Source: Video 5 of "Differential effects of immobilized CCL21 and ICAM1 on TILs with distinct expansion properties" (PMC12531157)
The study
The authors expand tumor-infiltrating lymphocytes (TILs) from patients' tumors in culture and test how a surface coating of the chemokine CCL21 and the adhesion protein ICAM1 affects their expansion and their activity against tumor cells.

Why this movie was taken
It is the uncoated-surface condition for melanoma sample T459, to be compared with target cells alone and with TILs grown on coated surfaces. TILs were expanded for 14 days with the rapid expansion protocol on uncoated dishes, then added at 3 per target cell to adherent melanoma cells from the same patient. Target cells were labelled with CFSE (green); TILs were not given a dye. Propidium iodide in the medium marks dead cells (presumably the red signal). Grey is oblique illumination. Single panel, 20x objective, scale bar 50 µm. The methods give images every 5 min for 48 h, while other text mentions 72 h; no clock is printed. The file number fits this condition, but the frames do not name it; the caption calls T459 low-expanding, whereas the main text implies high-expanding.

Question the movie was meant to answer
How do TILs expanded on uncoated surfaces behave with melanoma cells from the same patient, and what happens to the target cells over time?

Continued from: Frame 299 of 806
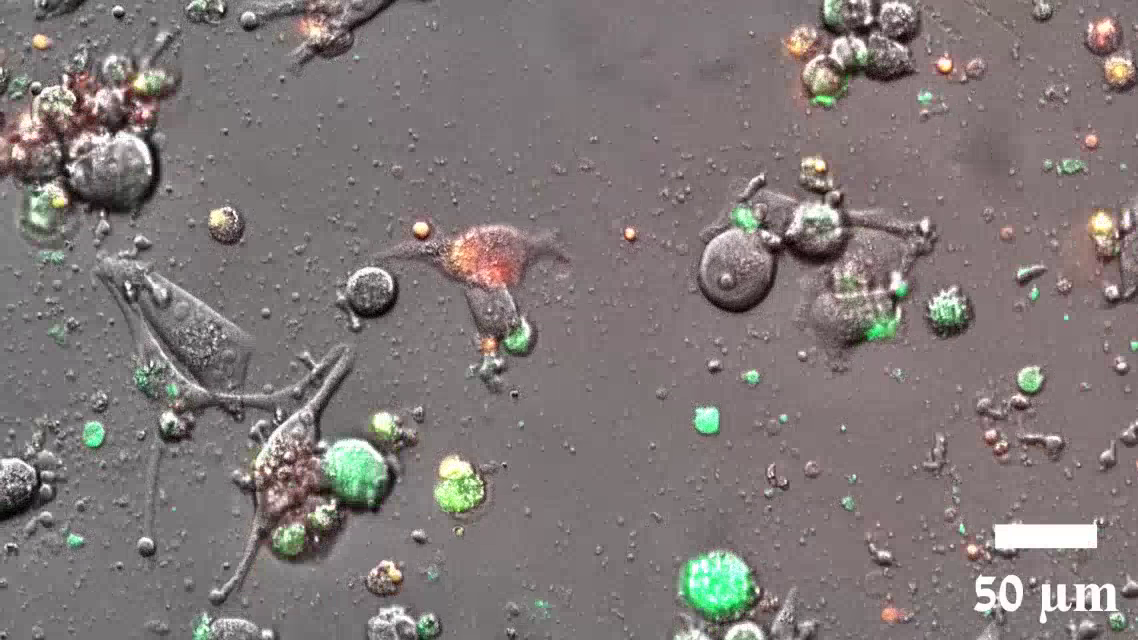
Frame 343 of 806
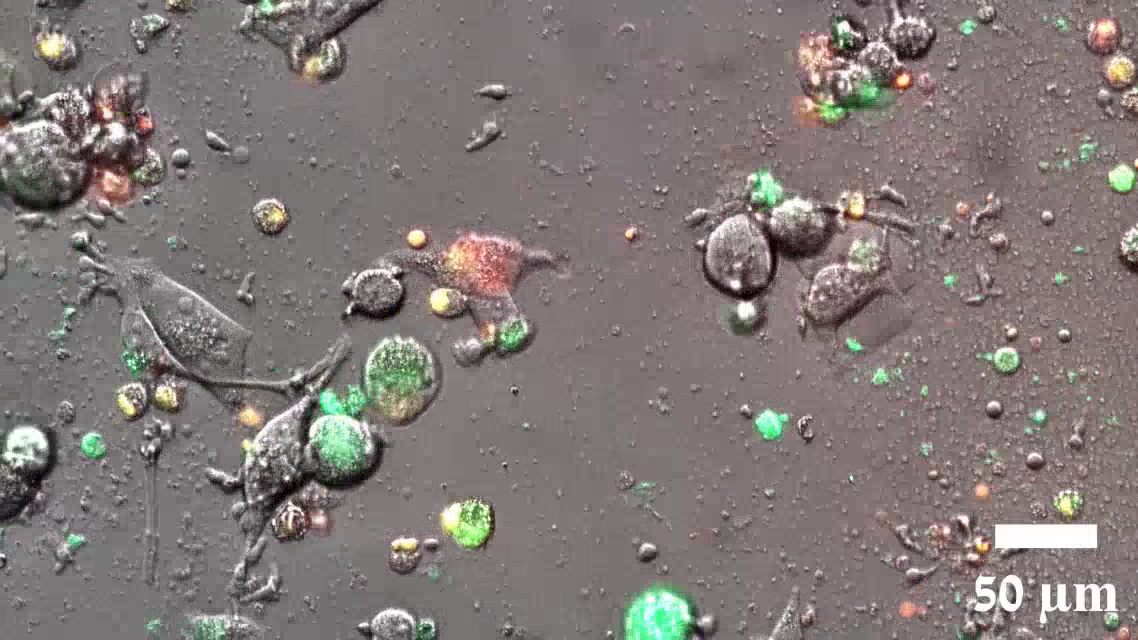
The surviving melanoma cells are being sampled repeatedly, and one now loses much of its spread area. In the right cluster, the broad cell draws its cytoplasm into a compact oval over the later part of the interval, leaving a thin margin on the dish. It shows no clear propidium iodide uptake, so cytoskeletal contraction with weakening adhesion is likelier than rupture; early apoptosis or reversible retraction both fit. The CFSE-bright patches leave it, supporting adhering fragments.

The granular target in the lower cluster sheds its stained covering and remains spread without clear propidium iodide. The earlier suspicion of its membrane failing is therefore weakened: the dye was probably in remnants lying on it. A large, weakly attached CFSE-positive cell shifts around this cluster, carrying a propidium iodide-positive body for part of the time.

TILs keep visiting the tip of the large polygonal cell, which stays flat, and several small cells crowd the isolated round target, without lysis. The large upper-left cell becomes CFSE-positive and then dim again, favouring rotation or overlap over permanent dye leakage.

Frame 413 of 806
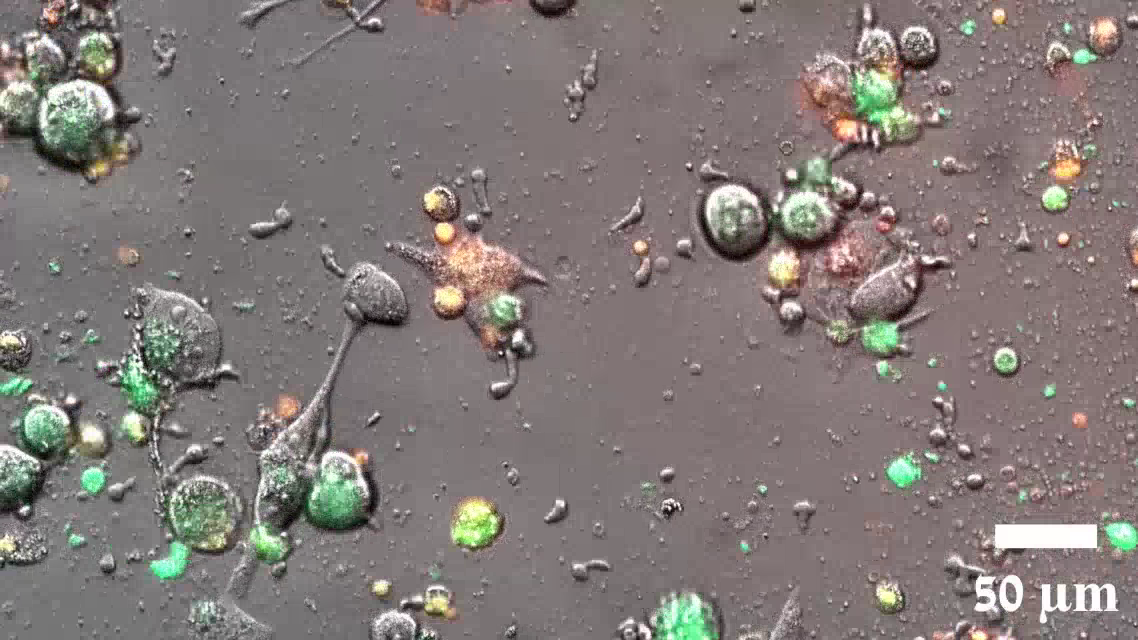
Another spread melanoma cell dies here, and the death is again selective. The branched cell keeps its shape to about frame 391, while TILs crawl around the tip it shares with the fused polygonal cell. Its far tip fragments first, and by frame 399 the body has broken into a fringe of blebs and lost its long side process; the remnants then gather into CFSE-bright clumps. Without clear propidium iodide, this suggests apoptosis: caspases dismantle adhesions while actomyosin drives blebbing. The lingering TILs make granzyme delivery plausible, but no single synapse can be tied to the collapse. The fused polygonal cell draws in its corners to a curved outline by about frame 379, before its neighbour breaks, and ends as a smooth, unstained dome. Lost tension from the neighbour therefore cannot have started it; early injury or its own contraction is likelier.

Elsewhere, the granular cell's upper process reaches the isolated round target and thickens into a taut bridge. That target becomes teardrop-shaped without staining, so TIL crowding has not killed it. In the right cluster, the contracted cell spreads again before narrowing once more, so its earlier retraction was at least partly reversible; stained material beside it leaves its fate uncertain.

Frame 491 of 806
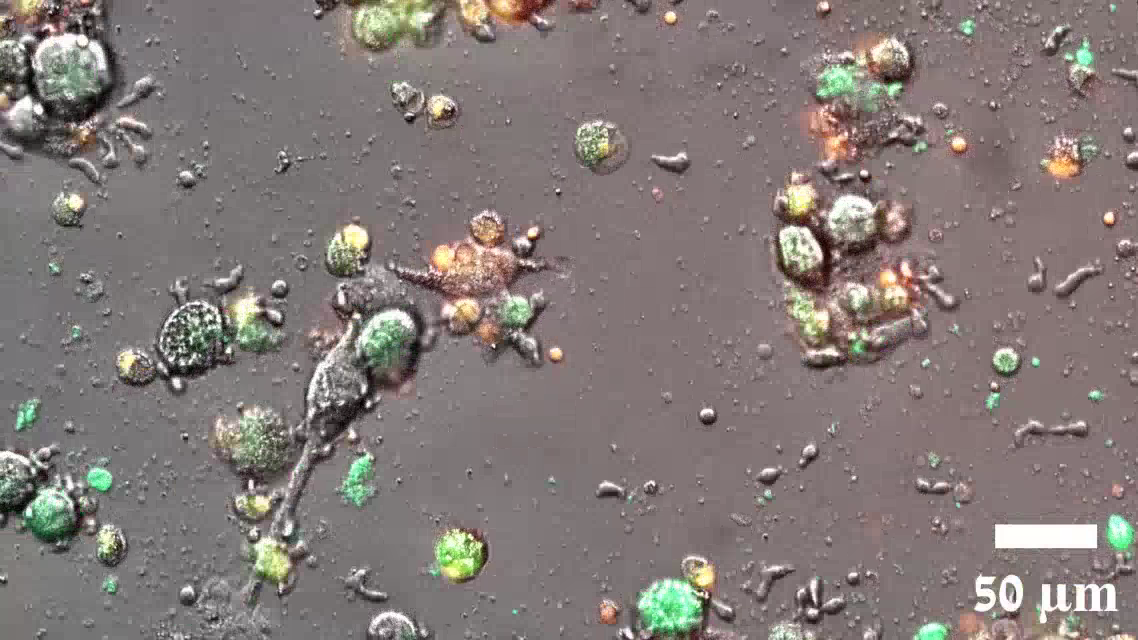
The melanoma group keeps losing anchorage, while one survivor actively pulls itself across the dish. The granular cell moves its body up its taut bridge toward the teardrop-shaped target, leaving a long thin process behind. Actomyosin contraction between anchored ends probably drives this, and the round CFSE-positive cell travels with it, presumably held by cell–cell adhesion. Late on, the teardrop target flattens and becomes faint, with stained debris beside it. Thin spreading or a lysed remnant could both explain this, and the arriving round cell now partly hides it.

The fused polygonal cell, a smooth dome last time, rounds fully by about frame 439, then turns coarsely granular from about 465 without clear propidium iodide. Early injury, probably apoptosis, now looks likelier than simple contraction. TILs touch its edge first, but no lasting synapse is evident.

In the right cluster, the contracted spread cell rounds into a dome by about frame 437 and then appears as a small ball pressed among the round cells, so it has lost its grip without clear staining; one of its round neighbours becomes rough. Elongated TILs gather beneath the large upper-left cell late on, so they remain motile, but that target stays unstained.

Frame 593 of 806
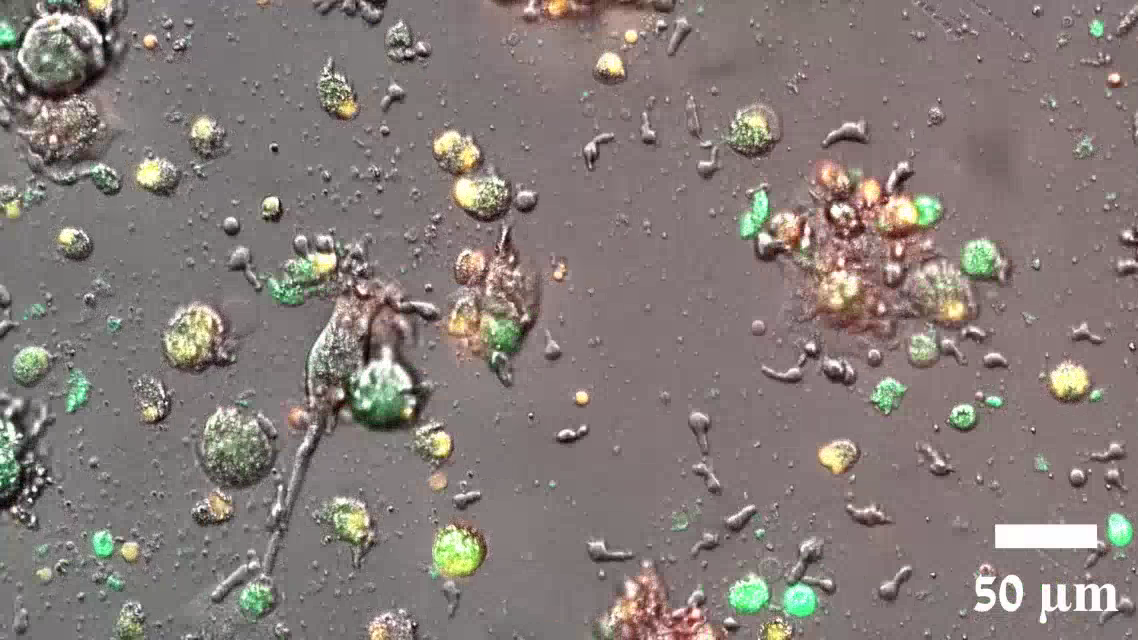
Membrane failure and loss of anchorage now dominate the tumour side. In the right cluster, a rough round target bursts between frames 501 and 503: its dark, domed body gives way to a flat, propidium iodide-positive mass with a pale balloon, much as the central spindle ruptured earlier. It leaves a textured patch with stained debris and a CFSE-bright round cell, so the patch is a lysed ghost. The rounded, coarsely granular fused cell excludes propidium iodide until about frame 543 and stains by 547–549, with pale balloons around it. That delay of nearly seven hours after it turned granular fits apoptosis progressing to secondary necrosis.

The faint remains of the teardrop target persist, then give way to stained material by about frame 576, favouring lysis over spreading. The migrating granular cell stays anchored by its long rear process, but stained material at its upper end leaves its viability uncertain.

TILs remain elongated and motile. Beneath the large upper-left cell, they touch a flat granular cell that rounds by about frame 585 and is diffusely stained by 593; TIL-driven lysis is plausible there, though spontaneous failure is not excluded. Others crowd the migrating cell and its round companion late on. The large upper-left cell still excludes propidium iodide.

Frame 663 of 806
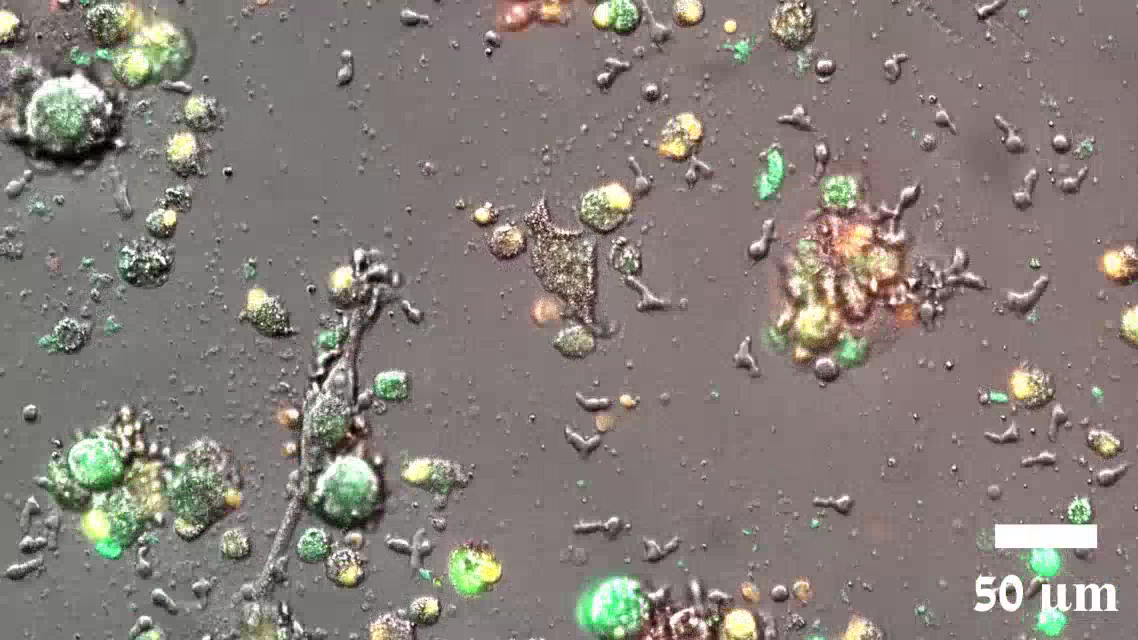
The granular migrating melanoma cell is still alive and now reverses course. Its body slides back down the long rear process, while a new, lengthening upper process keeps hold at the far end, so it becomes a two-ended spindle. Actomyosin contraction probably moves the body between two adhesions. This shape change without clear propidium iodide uptake weakens the last note's doubt about its viability; the stained material was probably debris. Its round CFSE-positive companion travels with it, also unstained.

TILs repeatedly cluster at the spindle's upper tip and along its shaft. By the end its body is narrower with small cells alongside, but no lethal hit is evident, so they may be engaging antigen or simply crawling along a convenient track.

The long-dead central spindle finally comes loose. Its stained corpse shifts some 25–35 µm away from the survivor, sheds the round stained bodies around it and loses much of its propidium iodide, leaving an angular, granular ghost. Dye loss this late probably means its DNA is being degraded or washed out, while crawling TILs or fluid drift could move it. CFSE-bright round cells and debris drift in from the left, joining the large granular round target, and TILs gather beside the stained right cluster, too late to show killing.

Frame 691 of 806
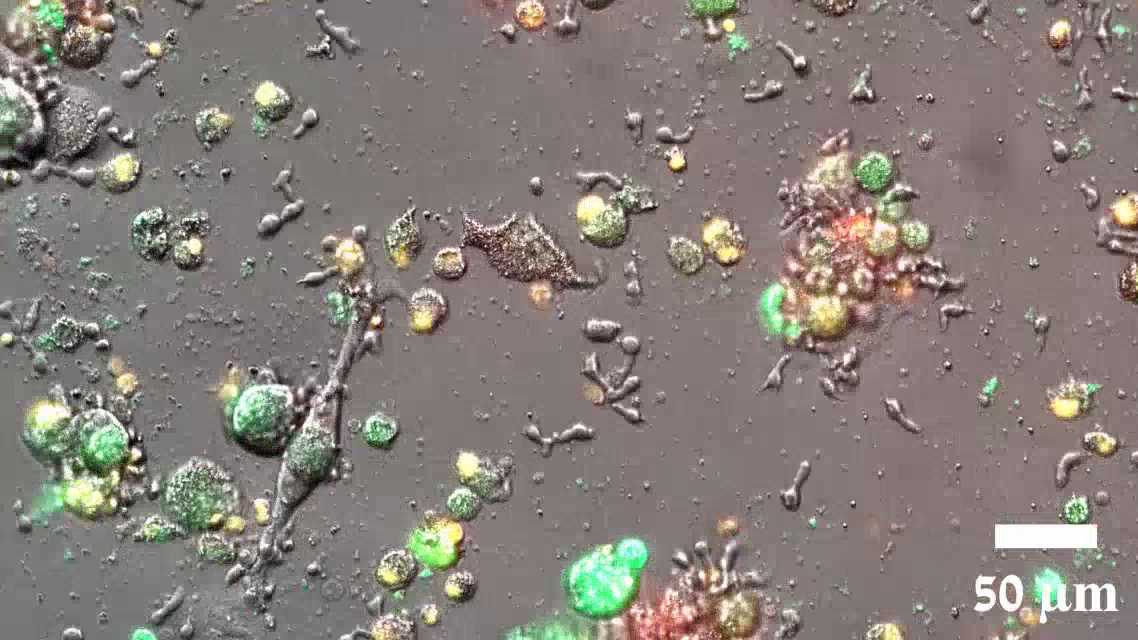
The granular melanoma cell remains anchored at both ends and alive by the evidence here: its body stays compact and nucleus-like bulges persist within a taut spindle that excludes propidium iodide. Its round CFSE-positive companion works around it, from beside the lower shaft to the upper side by frame 681, then settles against the left flank. It is probably rolling on weak cell–cell adhesions, with drag or TIL pushing possible. TILs still cluster at the upper tip and later along the lower process, yet neither cell is lysed.

The angular ghost of the central spindle pivots and stretches early, then shifts toward the granular cell. It has been dead for many hours, so this is passive: a loose remnant turned by the TILs and debris that touch it, not a contracting cell.

Beside the large upper-left cell, a flat, pointed cell becomes visible by frame 668 and rounds up by 691 with TILs at its edge and no clear propidium iodide. Retraction or early injury both fit, and TIL contact does not establish the cause.

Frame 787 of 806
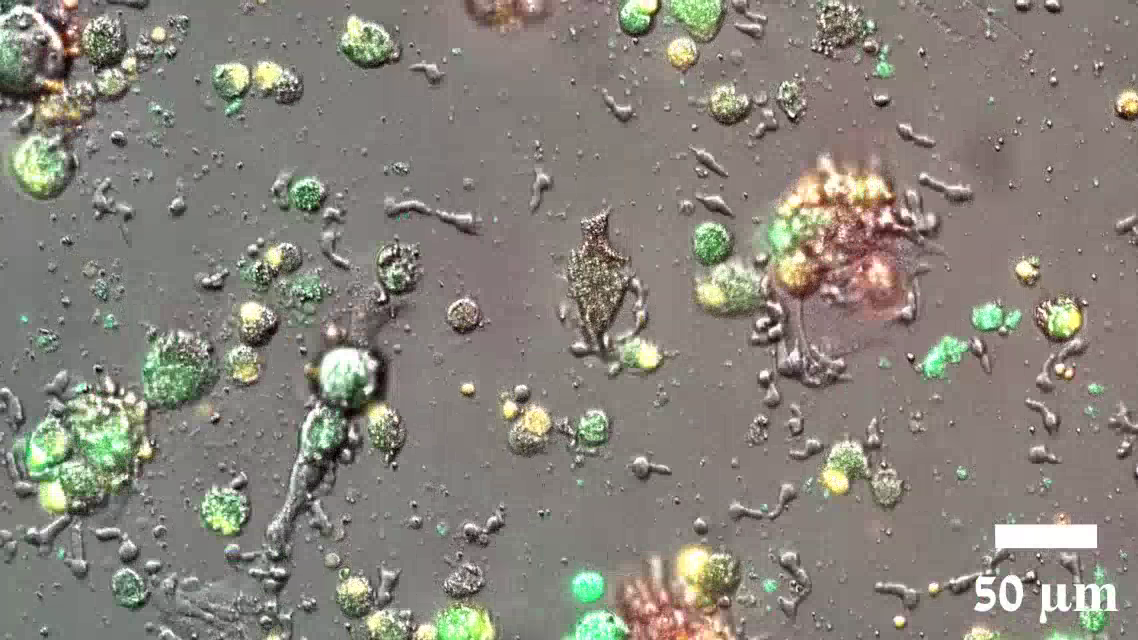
The granular melanoma spindle still holds on at both ends, while its companion climbs it. To about frame 747 the long upper process is plainly visible, with TILs along it; from 755 the round CFSE-positive companion sits on that process and hides much of it. When the companion shifts upward around 771, the tapered process shows again between it and the body, so the grip has probably not been lost, although some shortening is possible. The body, above a thicker lower stalk, excludes propidium iodide, and the companion is also unstained. TILs had clustered at the upper tip, yet neither cell is lysed, so repeated contact remains non-lethal here.

In the lower-left cluster, smooth CFSE-bright cells give way by 723 to a rough mass fringed with small propidium iodide-positive bodies. It persists, so apoptotic fragmentation is likely, although rotation could contribute. The stained right cluster pulls into a compact dome over a faint flat sheet. TILs crawl along its rim, arriving after death, and may tug it together.

The angular ghost of the central spindle pivots again, as a loose dead remnant would.

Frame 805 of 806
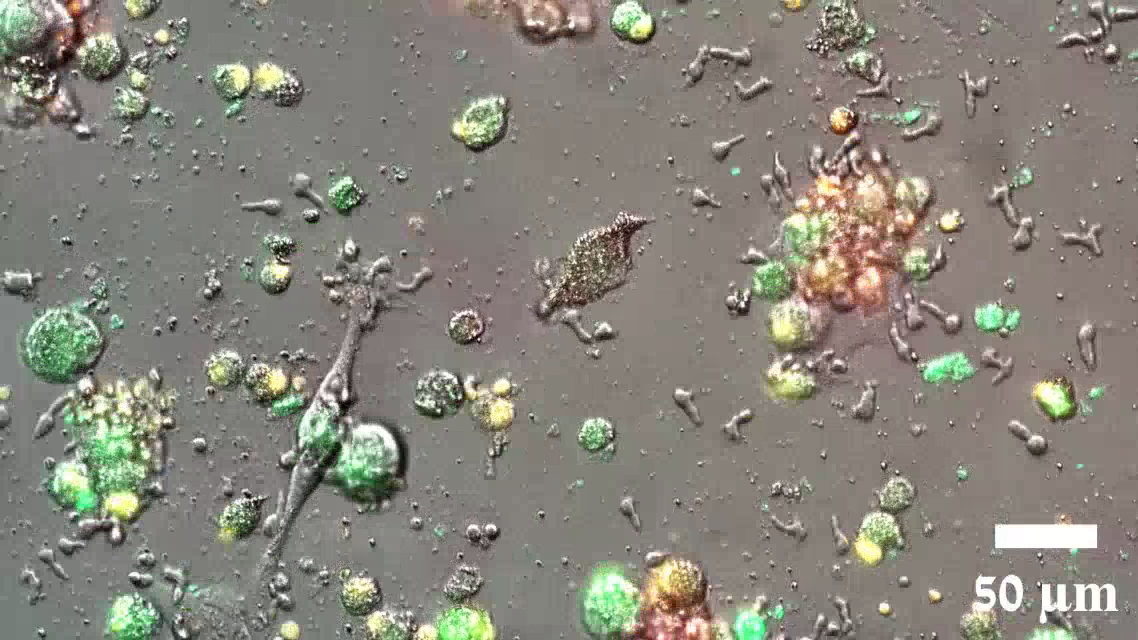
The granular melanoma spindle is still alive and still anchored at both ends. When its round companion slides off the upper process between frames 793 and 795, the process is already long, and by 805 it is taut with the body midway along the shaft and no propidium iodide uptake. A process of that length is unlikely to have regrown in about 10 minutes, so it was mostly hidden rather than lost. The companion moves down the left flank and reaches the opposite side by 805, still unstained, probably held by weak cell–cell adhesion. TILs crowd the upper tip again without lysing either cell.

The dead angular ghost pivots by frame 793, then holds. The lower-left mass keeps its stained fringe, while its granular round neighbour drifts away. TILs remain elongated and still gather around the stained right cluster.

The movie thus ends with motile TILs, extensive target death and at least one adherent survivor. The same patient's targets cultured alone instead keep spreading to this frame with few stained bodies, so TILs probably account for most of the loss, but tumour control is incomplete. At 5 min per frame this is about 67 h, longer than the stated 48 h.

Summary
Patient TILs must crawl, recognise peptide–MHC, hold on through LFA-1–ICAM1 and deliver perforin and granzymes; propidium iodide then reports membrane failure, often late. Times below assume 5 min per frame.

TILs crawled from the first hour and repeatedly contacted targets, most of which at first survived, flattened and remodelled. The first adherent cell collapsed into propidium iodide-poor blebs between frames 73 and 75 (about 6 h), probably by apoptosis. The central spindle shrank, ballooned and stained in place between frames 145 and 147 (12 h), suggesting membrane rupture. The slender spindle rounded by frame 185 and fragmented by 263 (22 h), while staining spread through the clusters. The branched cell blebbed between frames 391 and 399 (33 h). Its polygonal neighbour, probably the product of a fusion near frame 164, rounded by frame 439, turned granular and stained by 547 (45 h). A right-cluster target burst at frames 501–503 (42 h). By frame 593 (49 h) most adherent targets were gone or stained, and many CFSE-positive bodies also carried propidium iodide. The dead central spindle later came loose as a fading ghost. At frame 805 (67 h), motile TILs remained, as did a granular spindle and its round companion, both without clear staining.

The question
This movie, with its controls, answers most of the question. TILs expanded on uncoated surfaces stay motile and return to melanoma cells throughout (frames 15, 63, 593, 805), and most adherent targets die or detach, unevenly and over many hours (frames 75, 147, 263, 399, 503, 547). At least one adherent target survives to frame 805.

The same patient's targets cultured alone keep spreading to frame 805: stained area is about 1% of that field, against about 4% here, with about 5 stained objects against 35. TILs therefore probably cause most of the loss. CFSE fades in both movies, so fading alone is not death. No lasting synapse could be tied to a single collapse, many contacts were harmless, and some TILs reached targets already dead. In solid tumour targets, killing can need several sublethal hits from successive T cells [PMC8410835], which would fit. With TILs from coated surfaces, stained area reaches about 4.5% by frame 299, against about 2% here, and spread targets are nearly gone by frame 491. That suggests faster killing, but it compares one field each with different starting cells and display settings. The low- or high-expanding status of T459 cannot be judged here.

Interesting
1. Targets died in at least two ways: blebbing with staining absent or delayed by roughly four to seven hours (frames 75, 163–209, 391–399, 465–547), and rupture with ballooning and staining within about 10 minutes (frames 147, 503). Different lethal doses could explain this, as could gasdermin pores, which granzymes and caspases can open [PMC7794676]. The difference is fairly sure, its mechanism is not. Test with a caspase-3 reporter, annexin V, and caspase, gasdermin or perforin blockade.

2. The granular spindle moved along its own processes and outlived repeated TIL crowding (frames 491–805). It may have lost antigen or HLA, repair sublethal hits, or resist lysis; TILs may simply use it as a track. Survival is fairly sure, resistance is a guess. Test by staining HLA class I and ICAM1, imaging TIL calcium, and re-challenging recovered survivors.

3. Elongated undyed cells rise from about 10 in the field early to about 30 by frame 299, then stay at roughly 20–35, and later gather around the stained right cluster (frames 593, 805). Settling, activation, division, or attraction or adhesion to dying cells could explain this. The gathering is visible; the counts include some debris, so the rise is moderately sure. Test with dye-labelled TILs, tracking, and chemokine-receptor blockade.

